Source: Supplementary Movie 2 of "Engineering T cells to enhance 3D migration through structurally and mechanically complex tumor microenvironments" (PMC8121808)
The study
The authors make elastic gels with parallel nanoscale ridges and grooves, mimicking aligned tumour matrix, and test how stiffness and microtubule-targeting drugs affect T cell shape and movement.

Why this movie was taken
It is the high-magnification control (+DMSO, vehicle only). Activated primary human CD4+ T cells are on a polyacrylamide gel of 50 kPa shear modulus coated with human ICAM1. Imaging is label-free transmitted light (differential interference contrast according to the methods), so there are no fluorescent markers. Left: lower-magnification view, scale bar 20 µm. Middle and right: higher-magnification views of migrating cells; the middle panel shows a text card when its cell is out of view. Fine vertical stripes in the enlarged panels are presumably the ridges and grooves. The printed clock runs from 00:00:00 to 01:23:20, read as h:min:s (about 20 s per frame over 251 frames), although it is labelled 'sec' and the methods give 10 s intervals.

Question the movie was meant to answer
What shapes and protrusions do the control cells form on the grooved surface, and how do they move relative to the groove direction?

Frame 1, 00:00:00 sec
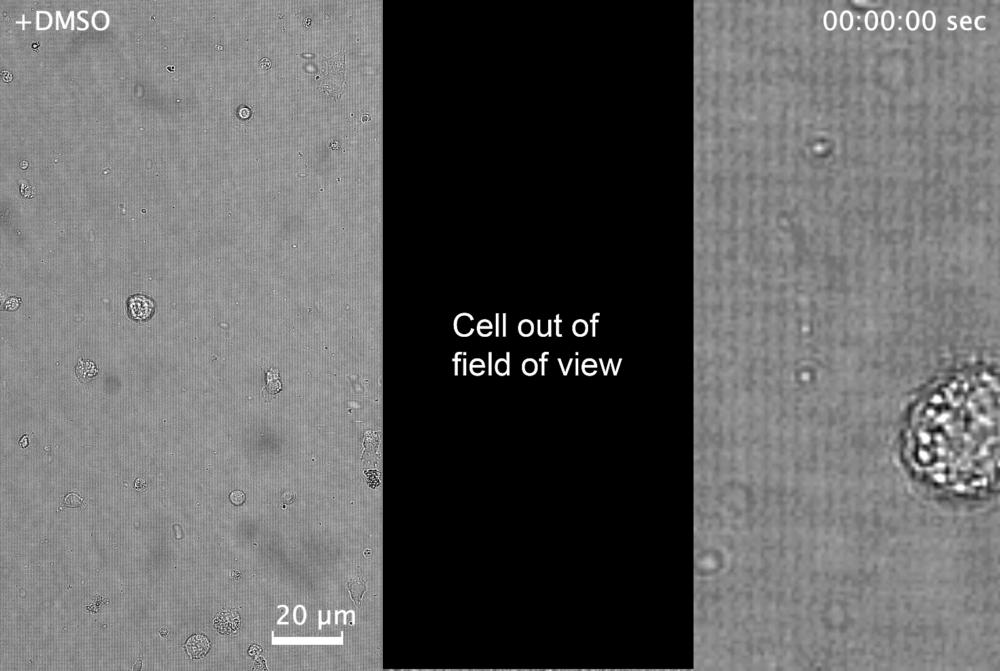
Activated human CD4+ T cells are crawling, or preparing to crawl, on an ICAM1-coated gel whose fine parallel ridges stand in for aligned tumour matrix. In T cells generally, the integrin LFA-1 binds ICAM1 and couples it to actin: Arp2/3-driven polymerisation pushes out a thin lamellipodium in front, while myosin II contracts the rear into a uropod, with the microtubule-organising centre usually behind the nucleus. Ridges can bias where adhesions and protrusions form, a response called contact guidance. Microtubules also restrain contractility by holding the RhoA activator GEF-H1, which is why the study perturbs them; these vehicle-treated cells supply the baseline with microtubules intact.

At this moment the population is sparse and mixed. Several cells are compact and round, about 7–8 µm across, so they are probably weakly spread or not yet polarised. A few others are flatter and drawn out roughly along the groove axis, suggesting that some have already adhered and polarised. The enlarged cell, partly outside its panel, is rounded and densely granular, with no clear lamellipodium or uropod. The second enlarged cell has not entered its view. One frame cannot show which cells are moving, nor whether elongation along the stripes reflects guidance.

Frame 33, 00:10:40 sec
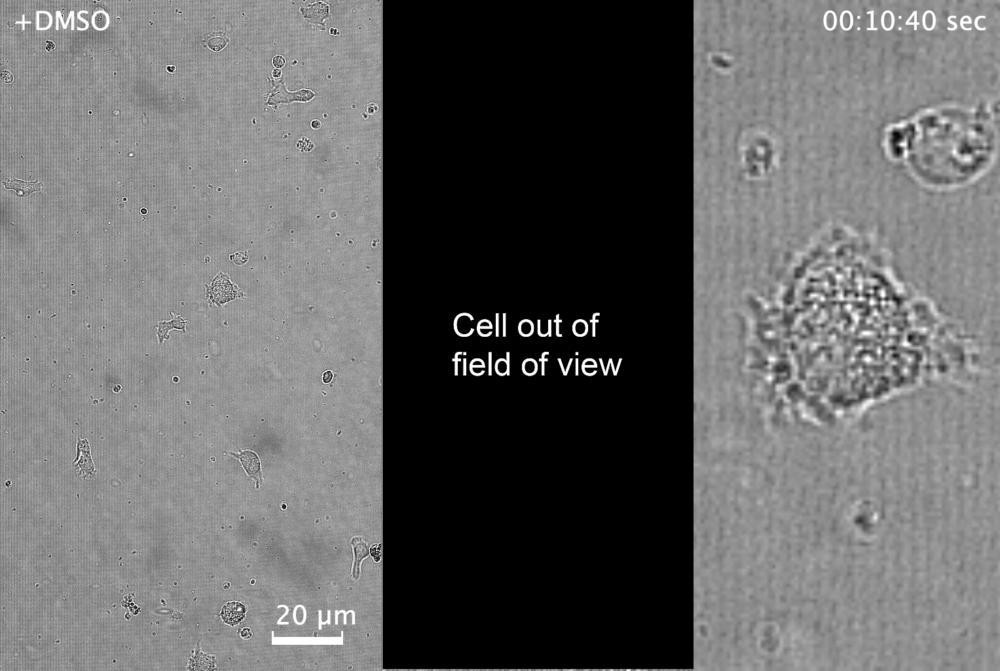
The T cells are shifting from weak attachment to active spreading, as expected when LFA-1 engages ICAM1 and branched actin flattens the edge. One compact round cell, about 9 µm across, is displaced about 29 µm, mostly across the grooves, by 2:20, then stops. At about 12 µm/min with no visible front or tail, this was probably drift or rolling on weak bonds. Once arrested it spreads, and from 4:20 it is the enlarged cell. The granular cell enlarged before then scarcely moves and is a different cell.

From 5:20 a tapered corner points across the grooves, and by 7:00 the cell is a polygon. Its straight edges suggest actomyosin tension strung between a few adhesion points. The opposite side extends ragged, short-lived lobes, and from 7:00 the cell creeps about 3 µm toward them, near 0.8 µm/min. A front–rear axis across the grooves is therefore already forming.

Across the population, more cells are now angular or drawn out, some along the grooves and at least one across them. Guidance, if present, is a bias here and not an obligatory track. Some cells remain round.

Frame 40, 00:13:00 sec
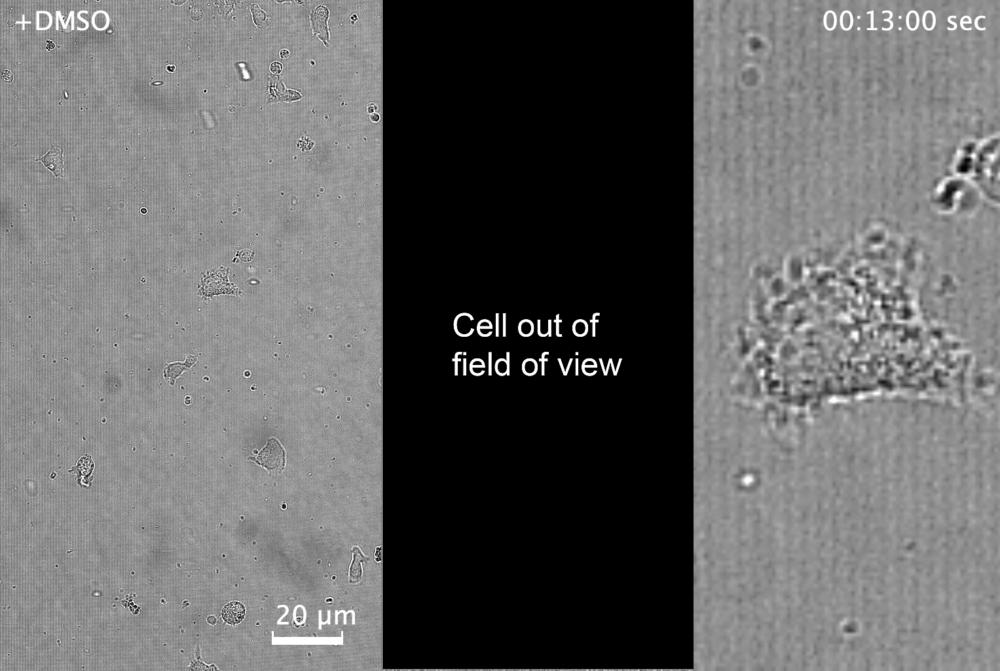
The enlarged T cell creeps obliquely while reorganising its edges, its tapered corner still trailing across the grooves. By 12:00 the margin on one groove-facing side has become nearly straight, anchored by a corner at each end, while the opposite margin keeps extending and withdrawing small lobes. Between 10:40 and 13:00 the straight margin is drawn in by about 2 µm as the lobed margin advances by a similar amount, so the body shifts about 2.5 µm, partly along the grooves. This probably reflects contractile actomyosin stretched between two adhesions on one side, opposed by actin-driven protrusion on the other. A few lobes reappear beside one corner at 13:00, so polarity remains provisional.

Elsewhere, one small angular cell travels roughly 12 µm, mainly along the grooves, lengthening and bending as it goes. Another spreads into a fan with a smooth, broad edge and shifts about 6 µm across them, while a cell drawn out along the grooves shortens and compacts. Crawling is therefore possible in both directions, supporting guidance as a bias at most.

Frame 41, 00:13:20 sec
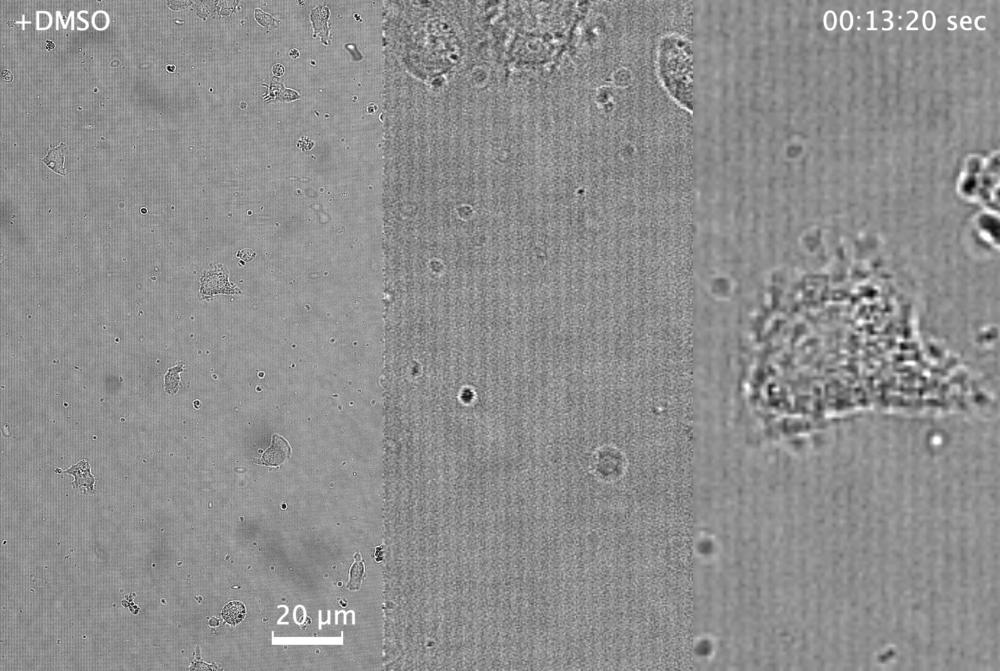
The T cells are remodelling their edges within one 20 s step, faster than they move their bodies, as expected when actin assembly and actomyosin pulling reshape the cortex around a few LFA-1–ICAM1 attachments. The enlarged cell's cross-groove corner narrows while its tip stays nearly in place, and the margin beside it becomes more concave. A fixed tip with a hollowing flank is what an adhesion under tension would produce, so the corner is probably a held rear attachment, although adhesions are not visible here.

Neighbours behave differently. One cell that had been compact along the grooves spreads into an angular shape with a cross-groove projection. Another withdraws its oblique extension and now lies more along the grooves. The fan-shaped cell keeps its broad curved front opposite a tapered rear, the most stable polarity here.

The middle view now includes parts of several cells, but without an earlier image their movement cannot be judged.

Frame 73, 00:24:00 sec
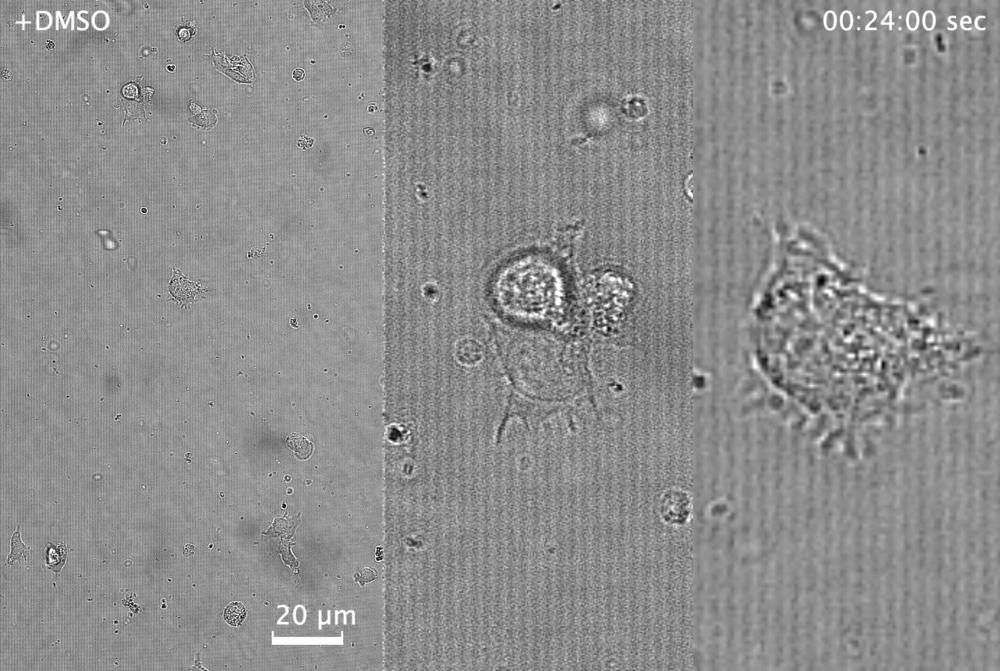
The enlarged T cell has committed to slow migration across the grooves, with its tapered corner as the trailing end. Its blunt front advances about 9 µm from 13:20, fairly steadily at 0.8 µm/min on the printed clock. The tail follows more unevenly: it lengthens the cell until about 21:20, then its end is drawn in by about 5 µm in the last 2 min 40 s. Probably LFA-1 adhesions hold the tail while actin advances the blunt edge, until rear adhesions begin to give way and myosin II shortens it. By 24:00 spikes extend from both flanks, roughly along the grooves. They could be filopodia or retraction fibres.

In the middle view, T cells touch and overlap, some rounded and others thinly spread. Concave margins span pointed corners, suggesting tension between attachments, and several fine projections follow the grooves. Partners change too much to track individuals securely. Here, protrusion orientation and body movement need not agree.

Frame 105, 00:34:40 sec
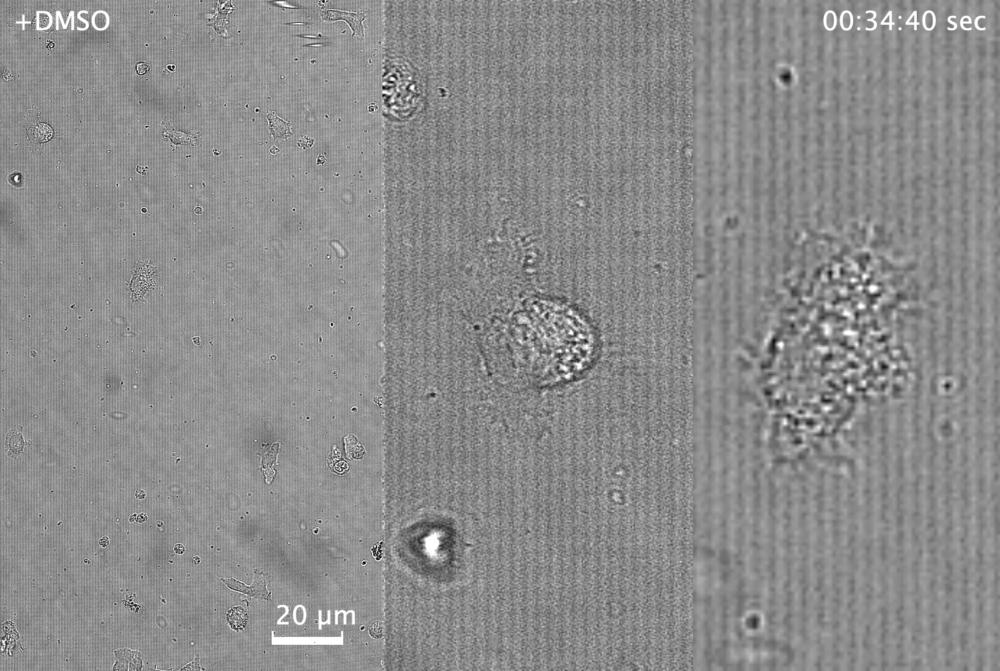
The T cells travel largely across the grooves here, while their bodies or leading edges can be widest along them, so long axis and direction of travel are separate. The enlarged cell loses its cross-groove tail by about 27:40, probably as rear adhesions release and myosin II pulls it in. It travels about 12 µm further toward its former blunt side, near 1.1 µm/min, and narrows from roughly 12 to 9 µm across the grooves while staying about 12 µm along them. Short spikes persist at both groove-facing ends.

In the middle view, the clustered cells part, so the contact was transient. The followed cell, probably the thin one from the cluster, first shifts about 14 µm mainly along the grooves by 28:00, then about 20 µm mostly across them, near 3 µm/min. It is stretched obliquely at 29:20; its tapered end then shortens, and by 33:00 it has a rounded body behind a thin, ragged sheet. Because it moves toward that sheet, the sheet is probably an actin-driven lamellipodium and the smooth, rounded margin the rear. One round cell elsewhere barely moves, so motility remains mixed.

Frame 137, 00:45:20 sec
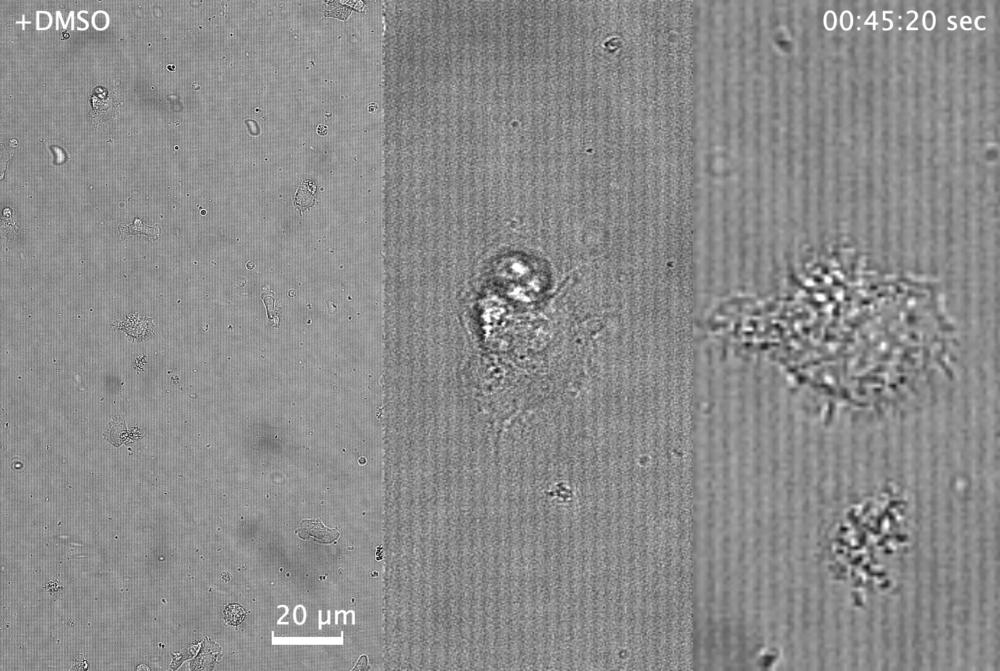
Both tracked T cells change course here, and each behaves as one polarised unit with a protruding front and a retracting rear. The middle cell first runs roughly 20 µm along the grooves, to about 40:00. Its ragged lamellipodium then swings through about half a turn, from along the grooves, to across them, to the opposite way along them, and the body follows, recrossing part of its path. The rounded granular rear stays broadly opposite, so actin assembly is probably shifting along the front, steering a U-turn without repolarisation. Net displacement is only about 20 µm, but the path is about twice that, near 3.7 µm/min.

On this run the cell reaches a small round body, 3–4 µm across, that has stayed in one place since the start. It touches the cell's flank by about 38:00, and is then pulled off the gel and carried at the rear through 45:20. T cell uropods are rich in adhesion receptors (PMC3619129), so capture there is plausible. The body is smaller than nearby spread T cells and could be a dying cell or fragment.

The other enlarged cell switches from cross-groove to mainly along-groove travel, about 13 µm. It stretches along the ridges with a narrow trailing end by 38:20, retracts that end by about 41:40, rounds, then forms a new cross-groove extension by 45:20, whether tail or front is unclear. Guidance therefore appears intermittent.

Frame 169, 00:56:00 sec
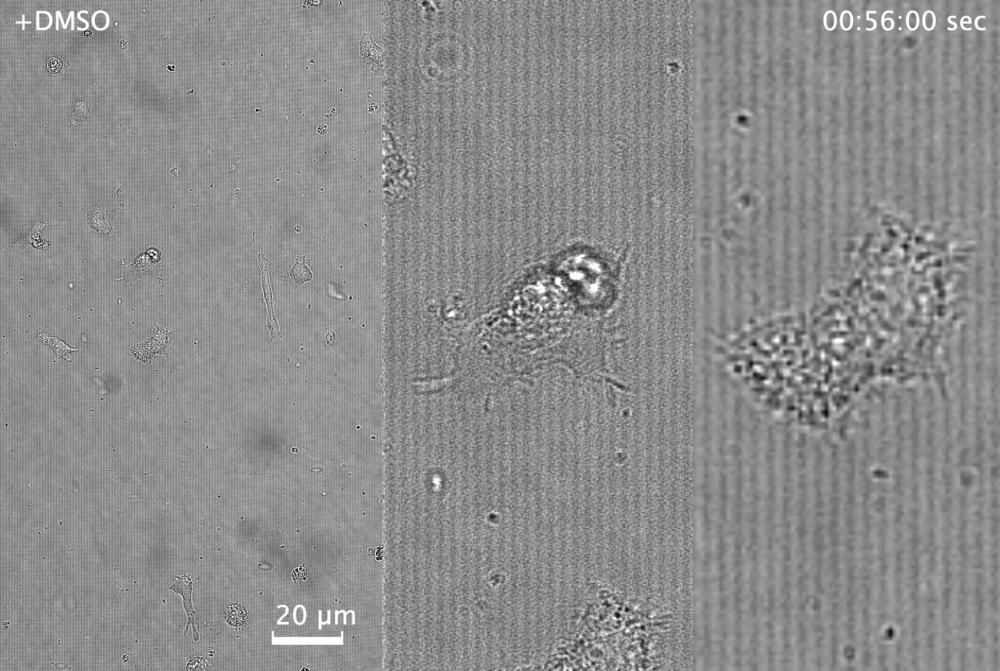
The T cell carrying the round body has completed its turn and now runs along the grooves, covering about 48 µm, mostly parallel to them, at roughly 4.5 µm/min. It covers more ground mainly because its path has straightened: speed along the path rises only modestly, from about 3.7 to 4.7 µm/min. The small body still held at its rear does not stop it, though this cannot show whether it slows the cell. The front first splits into several arms at about 47:00, narrows, then spreads across the grooves by 50:40. Competing protrusions probably resolved into one lamellipodium. The cell passes a stretched neighbour without stopping, and by 56:00 its front margin is concave between spiky corners, suggesting tension between adhesions.

The other tracked cell shifts only about 7 µm, obliquely away from its cross-groove extension, which was therefore probably a tail. It elongates across the grooves, then bends into two lobes, so its polarity remains weak.

Elsewhere, one cell, probably the same individual, doubles to about 25 µm along the grooves. Guidance is strong in some cells and weak in others.

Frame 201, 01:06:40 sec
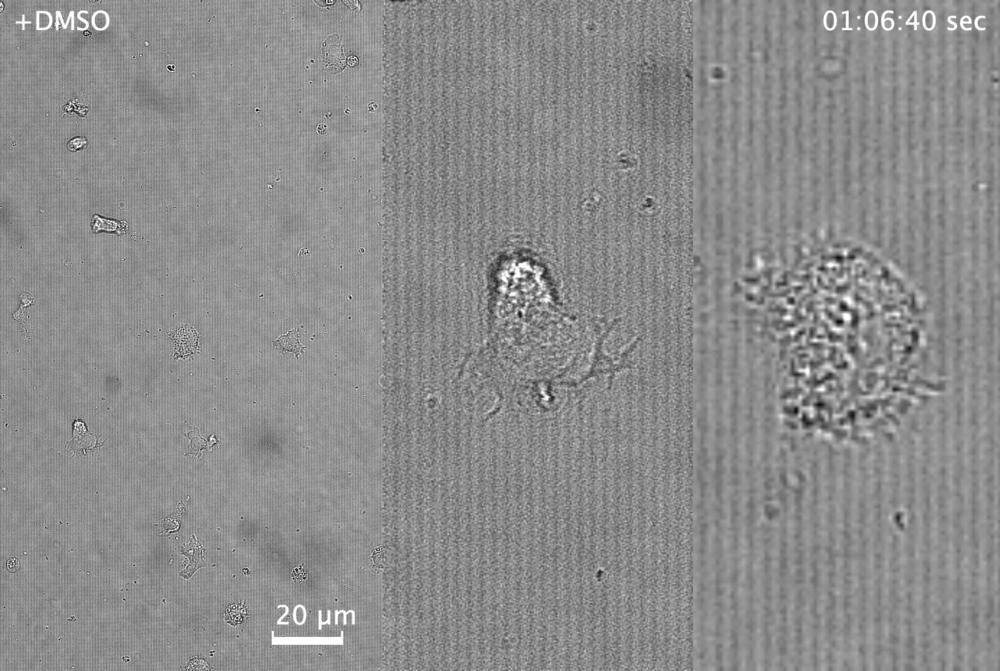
The T cell sheds its passenger early in this interval, then migrates persistently along the grooves, with actin probably extending its thin lamellipodium while contraction draws the body forward. The round body is still at its rear at 58:00 but lies free by 58:20, about 7 µm behind, as a granular sphere about 4 µm across. In the next 20 s it shifts nearly 10 µm, far faster than these cells crawl, so it is probably drifting; by about 59:00 it lies beside another cell. The attachment was therefore reversible, and the carrier's rear is a smooth dome once it has gone.

The carrier travels obliquely, about 17 µm by 59:40, then about 40 µm mainly along the grooves, near 5.7 µm/min. Its front nevertheless stays broad, roughly 10 µm across, and fine branches reach sideways from its margin, so travel can follow the ridges without confining protrusion to them. The rear narrows to a thick, bright column by 1:03:00.

The other tracked cell withdraws its trailing lobe, rounds by 1:01:20, and moves about 10 µm across the grooves before stalling. By 1:06:00 it has a curved margin on its former leading side and a notched rear, suggesting polarity that has yet to produce sustained travel.

The 25-µm cell no longer keeps that elongated shape, so strong alignment can also be temporary.

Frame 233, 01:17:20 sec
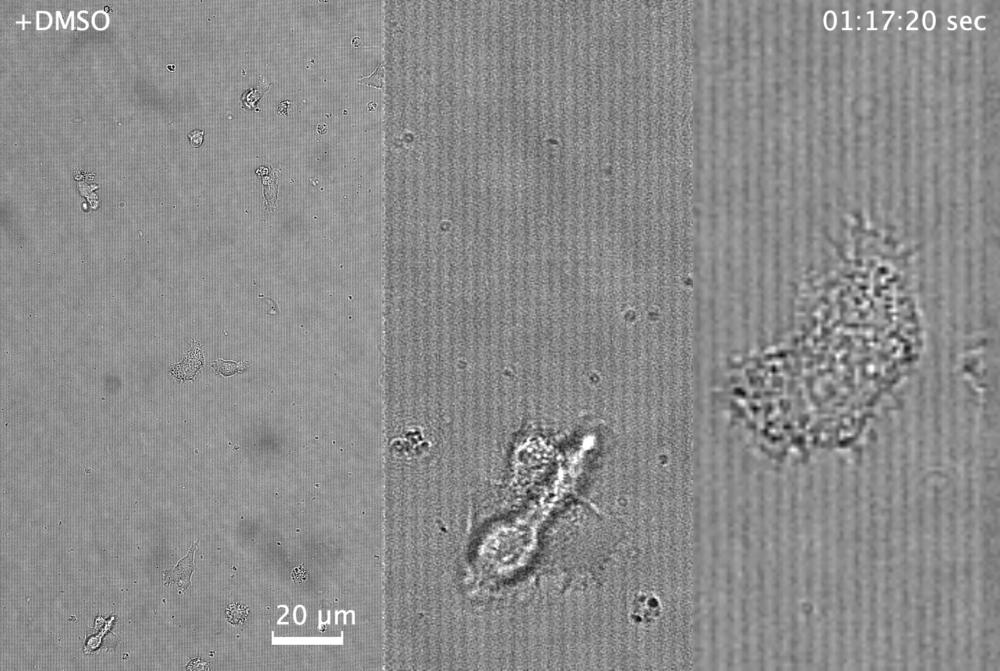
The tracked T cell keeps its front–rear axis through a collision, so meeting another cell neither halts nor repolarises it. It travels about 55–60 µm, mainly along the grooves, near 5 µm/min, but on a zigzag: it veers about 17 µm across them by 1:12:00, then drifts back. Its thin front meanwhile splits into arms with concave margins by 1:08:20, tapers to one point by 1:10:20, then broadens again, so actin-driven protrusion keeps reshaping and steers the detours around one overall heading.

A neighbour touches its flank at 1:12:00 as a thin sheet, and probably the same cell is compact and bright behind it by 1:13:40. It then slides forward along the flank, and by 1:17:20 it is a dumbbell lying obliquely across the tracked cell, with a narrow neck that suggests contraction between two thicker ends. It may be crawling over its partner's lamellipodium, although transmitted light cannot show which is on top.

The other enlarged cell shifts only about 6 µm, mostly along the grooves. It bends into a bean shape with spiky ends, so its earlier curved margin did not become a stable front. Another cell crosses the grooves toward it, about 17 µm, so guidance still does not prevent crossing.

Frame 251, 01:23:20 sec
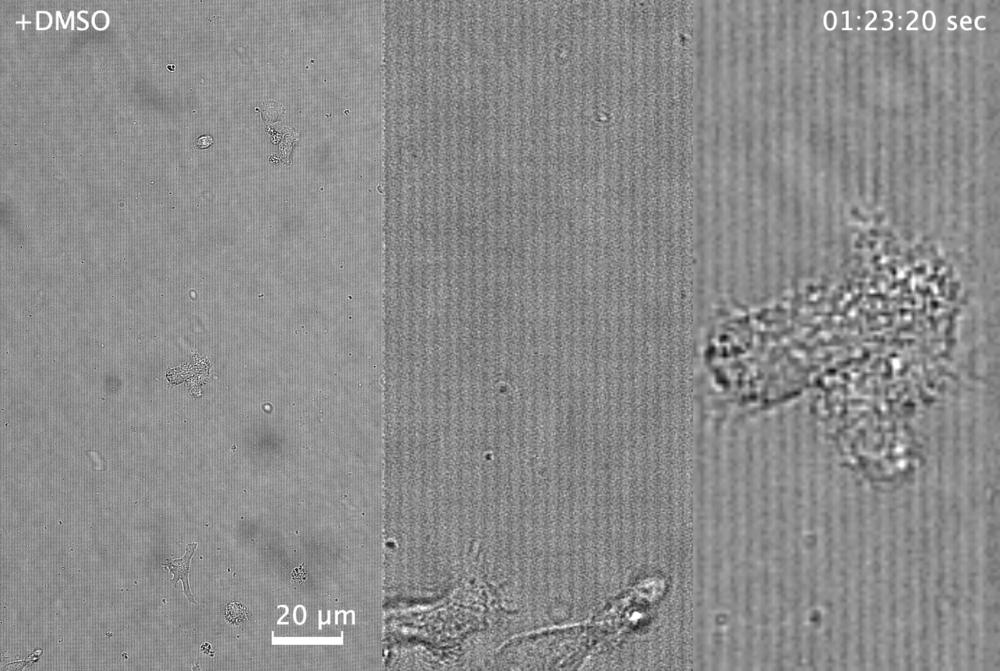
The T cells meet and overlap without obvious contact repulsion, but the outcomes differ. The incoming cell crosses the grooves, touches the bean-shaped cell by about 1:19:20 and overlaps its flank by 1:20:20. Rather than recoil, it remains there; by 1:23:20 a blunt lobe, probably its own, projects along the grooves. The resident cell scarcely travels and keeps its spiky ends. LFA-1–ICAM1 binding between activated cells could stabilise this contact, though crowding of two weakly polarised cells would look similar.

The dumbbell shortens and gives way by 1:19:20 to branching thin sheets, so its neck was transient. By 1:20:20 two bodies have parted: the bright, granular one, probably the tracked cell, continues along the grooves out of view, while the other appears to turn across them, with a thin front and rounded rear. Later identities are uncertain. A neighbour stretches to about 17 µm along the grooves with a side arm, so control cells end with alignment as a bias, overridden by individual polarity.

